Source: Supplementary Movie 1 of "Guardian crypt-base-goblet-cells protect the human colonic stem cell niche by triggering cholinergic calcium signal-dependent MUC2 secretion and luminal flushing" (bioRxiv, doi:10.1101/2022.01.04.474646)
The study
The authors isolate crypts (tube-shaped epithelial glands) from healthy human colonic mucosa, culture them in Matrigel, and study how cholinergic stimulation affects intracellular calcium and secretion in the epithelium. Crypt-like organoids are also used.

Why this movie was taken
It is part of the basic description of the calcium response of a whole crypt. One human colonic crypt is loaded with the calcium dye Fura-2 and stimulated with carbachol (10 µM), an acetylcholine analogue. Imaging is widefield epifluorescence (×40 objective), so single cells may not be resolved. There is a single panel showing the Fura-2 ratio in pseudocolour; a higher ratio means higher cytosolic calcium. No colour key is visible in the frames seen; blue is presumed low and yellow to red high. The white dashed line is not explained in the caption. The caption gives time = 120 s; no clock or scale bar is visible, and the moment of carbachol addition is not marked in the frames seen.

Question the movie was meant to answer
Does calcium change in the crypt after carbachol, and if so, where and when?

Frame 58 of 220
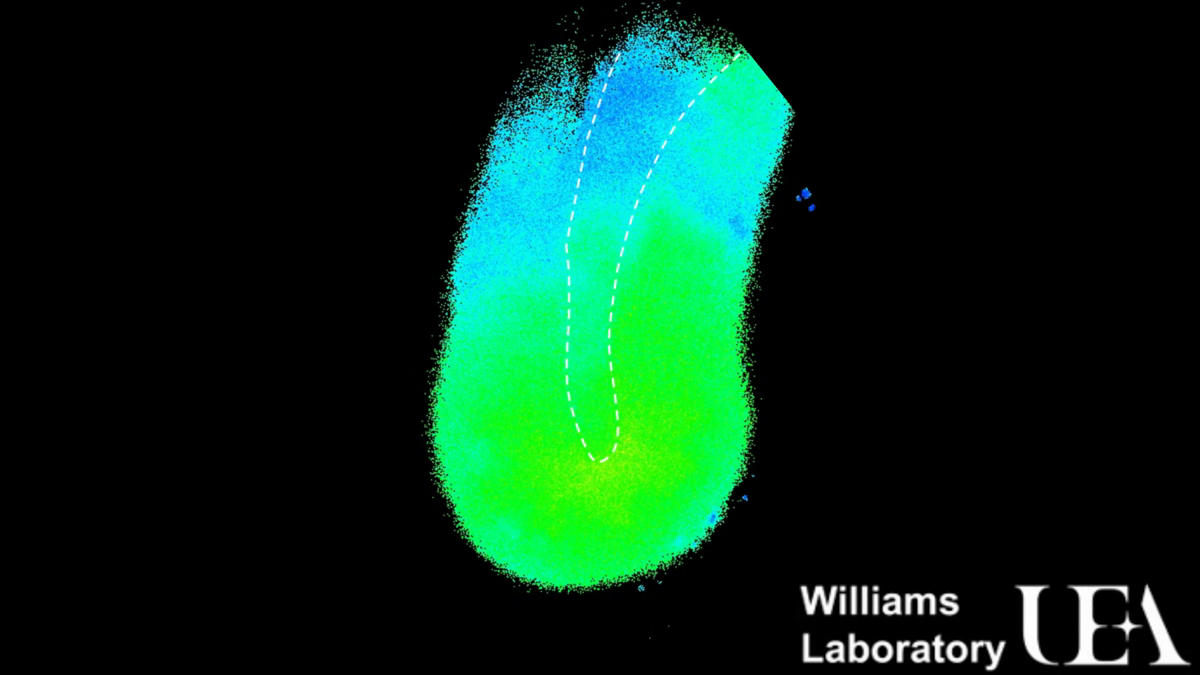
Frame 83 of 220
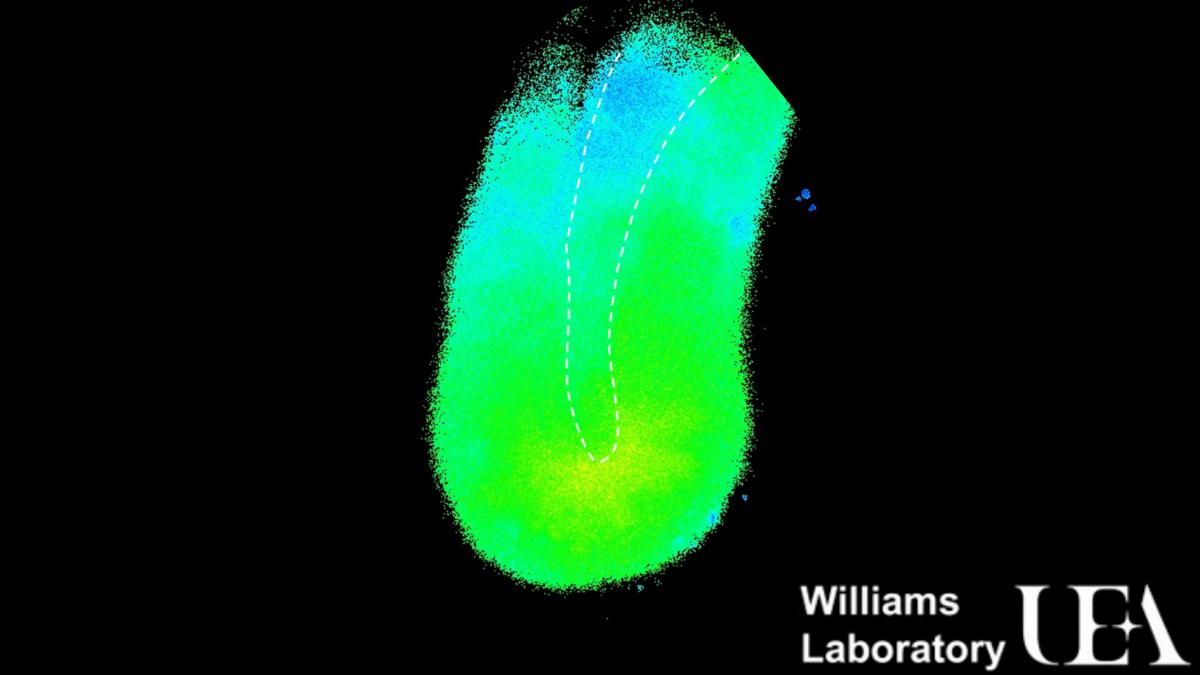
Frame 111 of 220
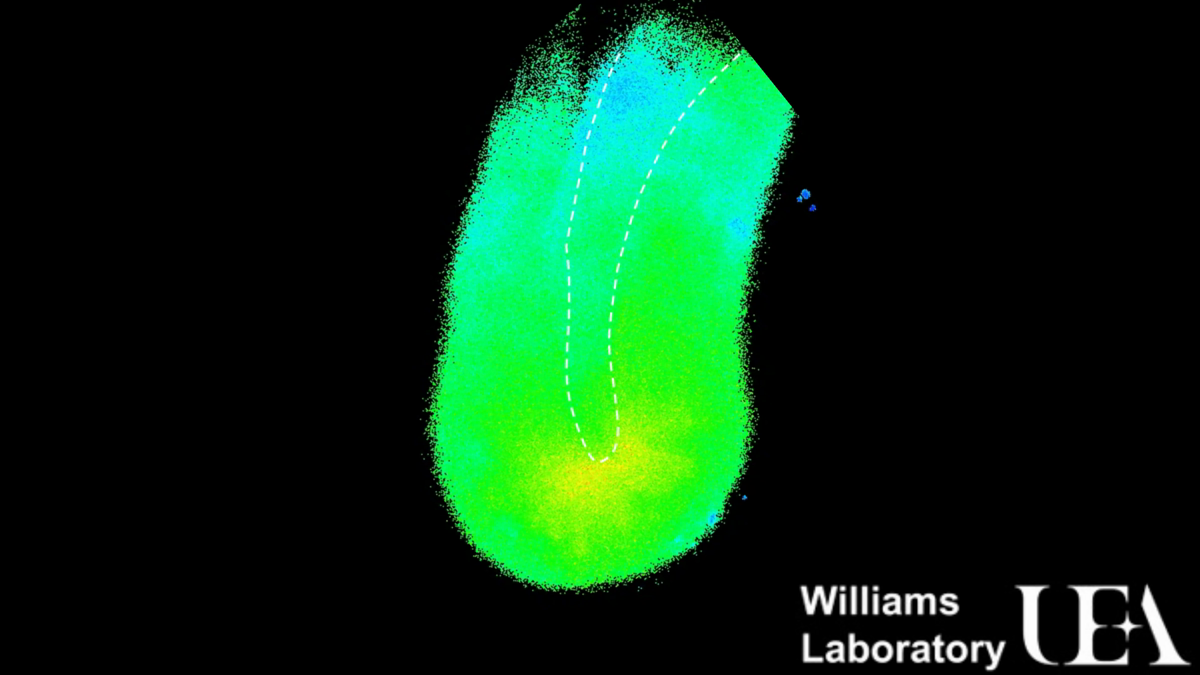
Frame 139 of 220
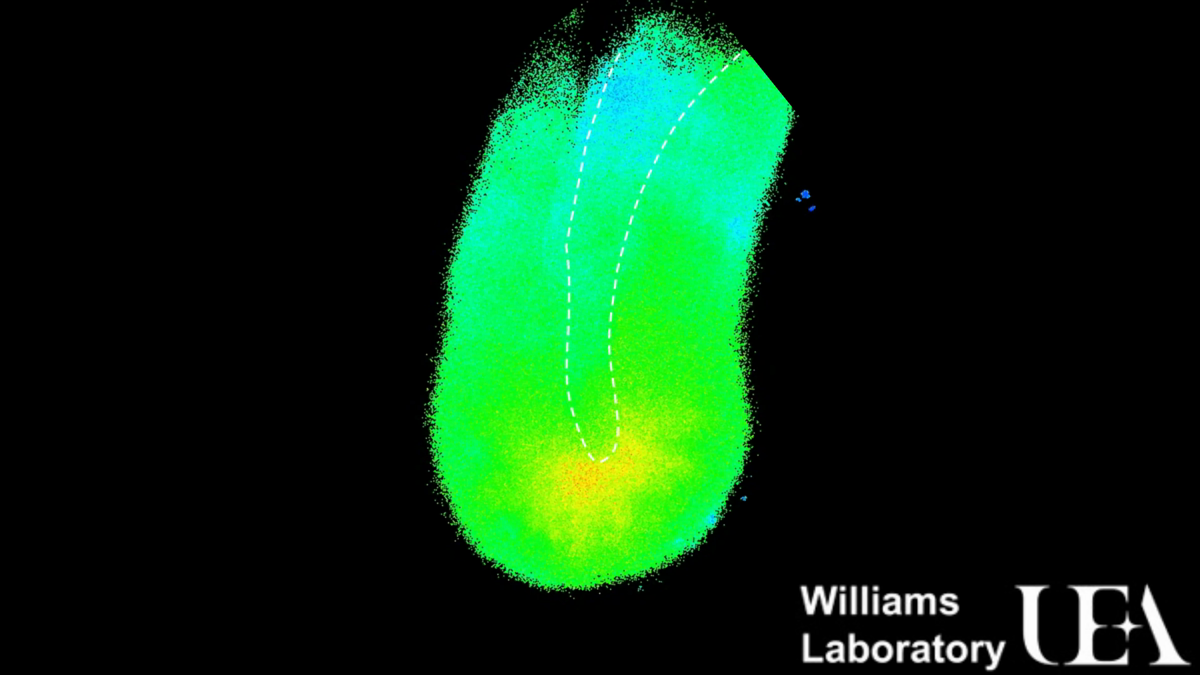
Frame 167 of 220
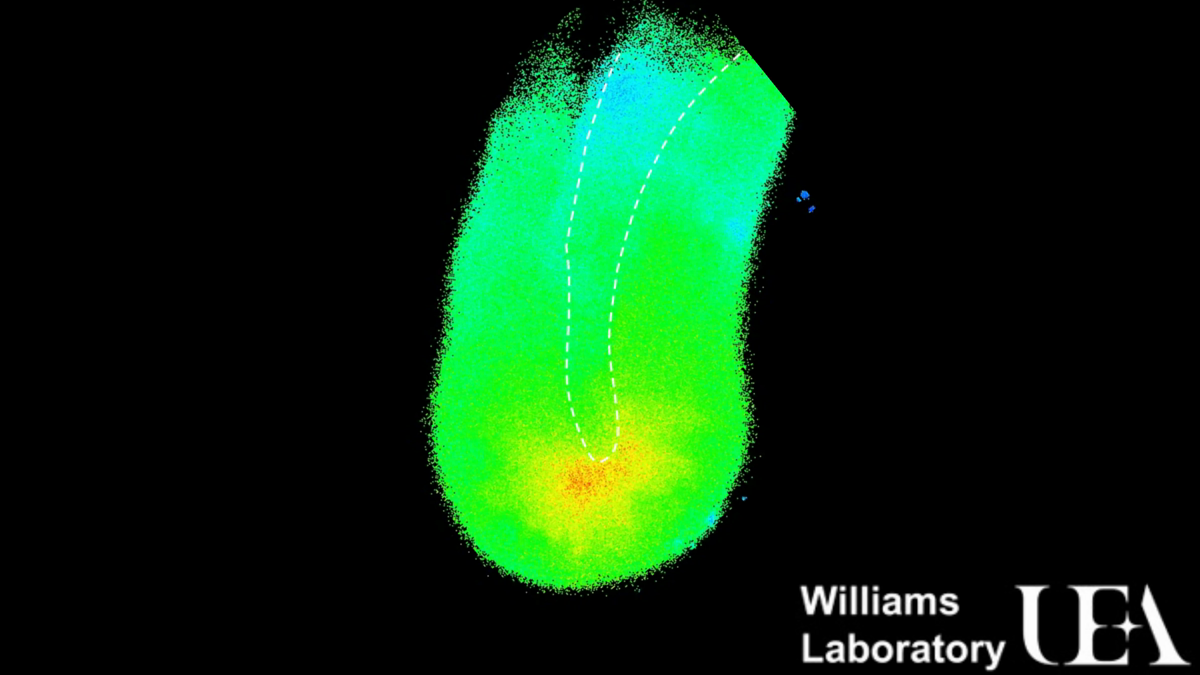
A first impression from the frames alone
A slow second climb builds a new calcium peak away from the first responders. Seen: after a near-plateau around frames 35-58, the ratio climbs again for about a minute, if frames are evenly spaced. The highest point settles below the lumen tip and toward the late wall, while mid-crypt on the originating side gains little. Established: muscarinic calcium responses often peak and then relax to a plateau, so a rising late phase is not the usual shape. Inference: different cells may start and sustain the response, or entry may grow locally. Slow tilt or refocus could also move the apparent peak.

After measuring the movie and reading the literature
Crypt calcium keeps climbing beside its starting site
After carbachol, the calcium signal at the base of one human colonic crypt jumps, pauses for about ten seconds, then climbs slowly for about a minute, and one patch next to the starting site ends up highest; the paper's own figures already plot both a late climb and a starting site being overtaken, in other preparations.

What this movie cannot tell comes first: which cells carry the late signal, and whether calcium entry, store release or focus change makes it. It shows one crypt, in widefield, as an uncalibrated colour ratio.

What is seen is a two-part response. The base rises steeply, pauses at about frames 34-57, then climbs until about frame 167 before nearly levelling. If frames are evenly spaced over the captioned 120 s, the pause lasts about 12 s and the climb about a minute. The pause and renewed climb appear in 65 of 84 base tiles, so the climb is not special to the new peak.

The brightest point moves about 60 px, one fifth of the base width. No base tile exceeds the starter tile at frames 25-29; seven clearly overtake it later, in one connected patch touching the starting site. A monotone colour palette cannot create that reversal, and neither clipping nor sideways drift explains it. Internal texture moves at most 4 px and remains well correlated, which also argues against gross refocusing, though a slow focus change remains possible. Debris rises by 0.04-0.06, so part of the general climb may be haze or drift; the patch gains 0.25.

One part of the first reading fails. The new peak does not belong to the lagging side: half-rise time does not predict late gain (r = -0.15), and the late wall gains little. The shift also begins by frames 31-41, before the second climb.

The best explanation, at about 55%, is an uneven sustained response in which a neighbouring basal region ends higher than the first responder. In confocal Movie 2, two of four other marked boxes pass the starter. Against it, neither confocal calcium movie shows a second climb, and in Fig. 2a the late hot patch overlaps the starting patch. Growing calcium entry is untested: the calcium-free trace still creeps upward with no significant amplitude change, but is too short.

The paper does not discuss the late climb but plots it. In Fig. 2b the base trace bends and keeps rising, and a Supplementary Fig. 5a control peaks, dips and rises again. Fig. 2h plots a starter being overtaken. Other control traces level off. The nearest other paper opened reports a declining plateau in mouse organoids (PMC12920202). What is left as new is only that both features coincide in this one crypt.

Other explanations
1. Slow axial focus or shape change (about 15%). For: secretion shortens cells and widens the lumen over minutes (Fig. 7d,e), and the outline grew early. Against: outline nearly static after frame 58; internal texture stays at correlation 0.90 or more with at most 4 px shift, against a 60 px peak shift. A fixed shading pattern could help that correlation, so it is not excluded.
2. Haze, background weighting or global ratio drift (about 20%). For: debris rises 0.04-0.06. Against: local gain 0.25, not proportional to the first phase. It may account for a share of the weak gains.
3. Dye or calcium in the lumen (about 5%). For: the patch abuts the lumen tip; a Movie 3 luminal strip rises from 0.37 to 0.81 while other ROIs fall, though F/F0 is prone to movement there. Against: the patch lies below the drawn lumen, whose interior is no hotter than the walls.
4. Palette, bleaching or ratio non-linearity (about 5%). Can bend a trace; a monotone palette cannot reverse rank.

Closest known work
Nearest: the source preprint, opened (Figs 2a,b,h; Supp. Fig. 5a,b): late climb and overtaken starter are plotted, in separate preparations. Nearest other paper opened: PMC12920202, mouse small-intestinal organoids, Fura-2, 50 uM carbachol. Same: muscarinic Fura-2 response in gut epithelium with two phases. Differs: fast peak then slowly DECLINING plateau, attributed to capacitative entry; no late rise or map of the maximum seen in the passages read. PMC5790495, keyword-opened: its abstract links carbachol responses in duodenum to store-operated entry; no crypt map seen. PMC6949263, keyword-opened: no calcium passages. Not read: Lindqvist 1998 and the laboratory's earlier human crypt paper (a guessed id, PMC2277011, was not in the collection). Left as new: only that both features occur together in this crypt.

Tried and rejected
Link between late response and late gain: rejected, r = -0.15 over 84 tiles. Clipping: none. Lateral drift: at most about 5 px at the outline and 4 px inside. Spliced or repeated frames: no sign. Uniform drift as the whole cause: debris gains 0.04-0.06 against 0.25. Exact crossing frame: not stable, 46 to 76 with ROI size. Movie 3 as a repeat: not accepted, cells relax and the strip may be movement. My own first wording that the confocal movie repeats the finding: narrowed, it repeats overtaking only.

